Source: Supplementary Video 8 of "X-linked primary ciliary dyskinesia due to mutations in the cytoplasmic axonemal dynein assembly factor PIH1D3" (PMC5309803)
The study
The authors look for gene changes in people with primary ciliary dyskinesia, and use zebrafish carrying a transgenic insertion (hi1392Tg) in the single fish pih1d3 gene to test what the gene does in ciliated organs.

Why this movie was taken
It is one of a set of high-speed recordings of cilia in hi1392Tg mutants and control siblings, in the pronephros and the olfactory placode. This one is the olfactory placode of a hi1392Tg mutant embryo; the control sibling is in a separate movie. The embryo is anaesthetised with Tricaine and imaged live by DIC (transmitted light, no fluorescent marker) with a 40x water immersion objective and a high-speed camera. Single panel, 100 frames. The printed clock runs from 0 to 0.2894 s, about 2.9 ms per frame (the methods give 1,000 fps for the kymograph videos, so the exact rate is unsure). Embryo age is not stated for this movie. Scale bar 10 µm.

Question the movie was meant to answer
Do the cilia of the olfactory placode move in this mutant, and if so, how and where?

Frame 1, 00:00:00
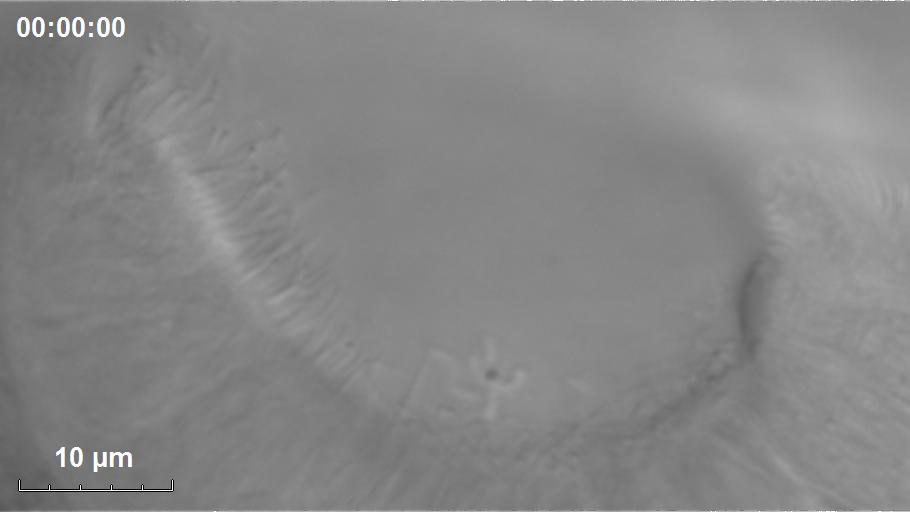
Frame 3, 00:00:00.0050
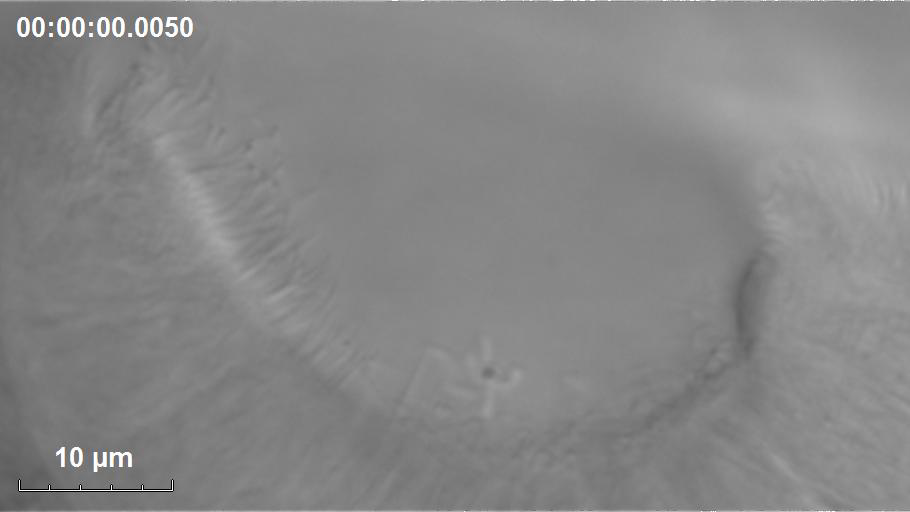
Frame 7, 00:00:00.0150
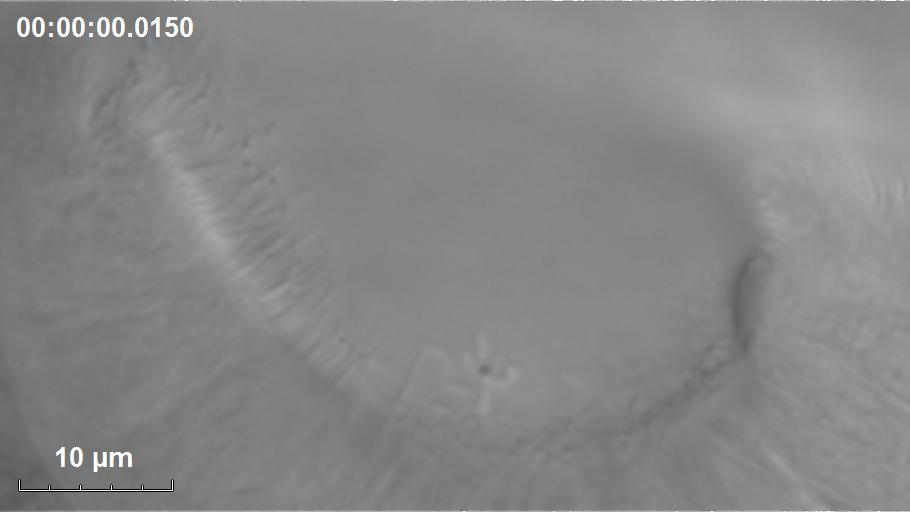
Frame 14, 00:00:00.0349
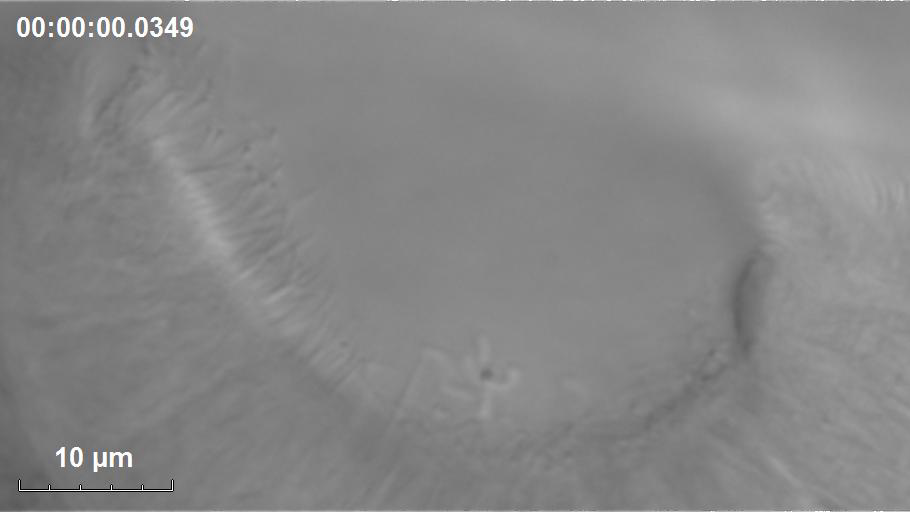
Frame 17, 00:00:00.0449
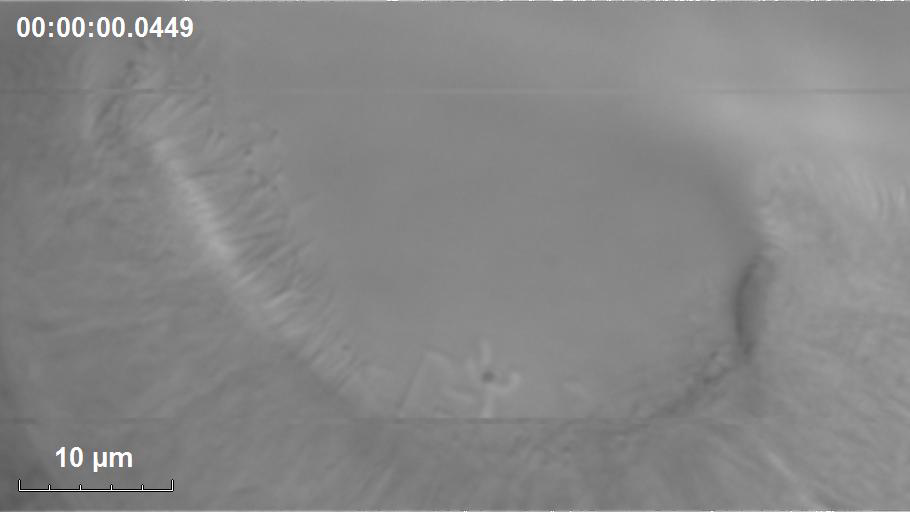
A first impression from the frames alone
The mutant's nasal cilia are fully built but show no residual movement, not even a stiff flicker. Seen: every resolvable cilium in the fringe keeps its tilt, spacing and curvature, including during the evenly sampled stretch of frames 51-63 (about 2.5 ms per step). Per the notes, sampled tips stay within about 0.06 µm of their bases while the whole tissue moves by up to about 0.8 µm. Known: losing only some dynein arms, or disturbing axoneme order, often leaves slow, stiff or flickering beating. Inference: complete stillness fits a broad loss of motor force, of both outer and inner arms, better than a partial defect, and it seems uniform along the fringe with no escaping cells. The movie shows no motors, and thermal bending of a 5 µm cilium would probably be too small to see here, so stillness does not tell us how stiff the axonemes are.

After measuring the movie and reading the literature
Mutant fish nasal cilia stay still
In one zebrafish embryo lacking a gene that helps build ciliary motors, none of 206 points measured along the cilia of one wall of the nose pit moved more than the tissue beneath during about 0.17 s, while the sibling's nasal cilia beat at roughly 30-50 Hz; the source paper already reports this paralysis.

What cannot be tested comes first. There is one mutant nose movie, no nasal electron microscopy or dynein stain, and no marker for beating against sensory cells. The cause of the stillness is therefore inferred for this organ.

The stillness itself is real. The embryo drifts by about 0.7 µm. After alignment, 0 of 206 points on the fringe have a rhythmic movement above 0.05 µm in frames 46-100; the median is 0.008 µm, against 0.009 µm at 183 points in the tissue beneath, and 13 of 206 pass the tissue 95th percentile where about 10 are expected. In the evenly timed frames 50-65, tips follow their bases to 0.007-0.024 µm at 7 of 7 sites, and an added 14 Hz sway of 0.1 µm is seen at all seven. The same displacement measure gives 0.18 and 0.08 µm in the sibling nose, which beats at about 33-50 Hz. One crude measure went the other way: raw brightness residuals are slightly higher in the fringe than in tissue. The fringe has sharper texture, and the effect disappears once this is corrected for. Jumps around frames 19-32 are carried-over camera rows, so those frames were not used.

The interpretation is partly supported. Loss of dynein arms is the likely cause: the allele is null and arms are reduced or lost, but in pronephric cilia. Stillness does not by itself identify loss of both arms, because the same line keeps occasional slowly beating pronephric cilia (Fig. 4d). Video 6 shows one, changing at 0.035, 0.082, 0.140, 0.185 and 0.247 s, about 19 Hz; its displacement is 0.077 µm against 0.032-0.039 µm in its surroundings, so the method can detect residual motion in this line.

"Uniform, with no escaping cells" holds only for the wall in focus. In normal larvae beating cells ring the rim while central cilia lack arms and stay still, and olfactory neurons do not express the motility genes tested. Some of this fringe may be still in any fish. "Fully built" rests only on ordinary shape.

The source paper already states that mutant cilia are virtually immotile in both organs, citing these videos. Its Supplementary Figs 10 and 11 add pronephric structure and mRNA rescue but no nasal data. Loss of the same gene also stops Kupffer's vesicle cilia in another zebrafish allele and strips dynein markers from rat nasal cilia. Only a numerical upper bound is added. I rate this as ordinary and already reported.

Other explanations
1. Part of this fringe is sensory-neuron cilia that never beat (about 0.35 for an appreciable part; about 0.07 for all). For: wild-type pits have motile cilia at the rim and immotile cilia lacking dynein arms in the centre; olfactory neurons do not express the motility genes tested. Against: the sibling moves over much of its pit, though plane and shape differ. Untested here; it weakens "uniform, no escaping cells".
2. Rare residual beating elsewhere in the pit or at other times (about 0.3). One plane and 0.29 s. Sustained 14-19 Hz beating in view is excluded above about 0.05-0.1 µm; sparse twitches, out-of-focus cilia and events in the torn frames 16-34 are not.
3. Partial arm loss that still stops the beat (about 0.15): not excluded, no nasal axonemes examined.
4. Tricaine or poor health (about 0.05): methods give the same anaesthesia and the sibling beats, but this is one mutant and one sibling.
5. Camera or compression hides motion (<0.03): drift and tears are visible, no duplicate frames, noise nearly uncorrelated between frames, and a floor particle jiggles by 0.02 µm.

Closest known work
Nearest: PMC5309803 (source, opened): same movie, same conclusion. Left as new: only a numerical upper bound for one wall of one nose.
PMC6008050 (opened, passages): zebrafish twister null, all Kupffer's vesicle cilia immotile, almost all sperm immotile. Same gene; other organs and allele.
PMC10601634 (opened, passages): Pih1d3 knockout rat nasal cilia lose inner- and outer-arm markers. Same gene, nasal tissue; other species, no motion bound in the passages read.
PMC8393663 (opened, passages): wild-type zebrafish pit has motile rim cilia and an immotile central patch without arms. Bears on rival 1.
PMC10810531 (opened, passages): olfactory neurons lack tested motility genes. Bears on rival 1.

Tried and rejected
Jumps at frames 19-32 looked like a twitch; they are carried-over camera rows. A simple torn-row detector missed them and was discarded. A first tracking run returned nothing and was replaced. Raw brightness residuals put the fringe slightly above tissue and did not separate still from moving cilia across movies (still pronephric bundle maximum 25.6, moving spot 13.8), as torn frames and edges dominate; displacement-normalised tests replaced it. The lowest tip site (0.024 µm) has weak texture and was masked in the dense map. Aliasing is unlikely: many steps are irregular and the sibling beat is resolved.

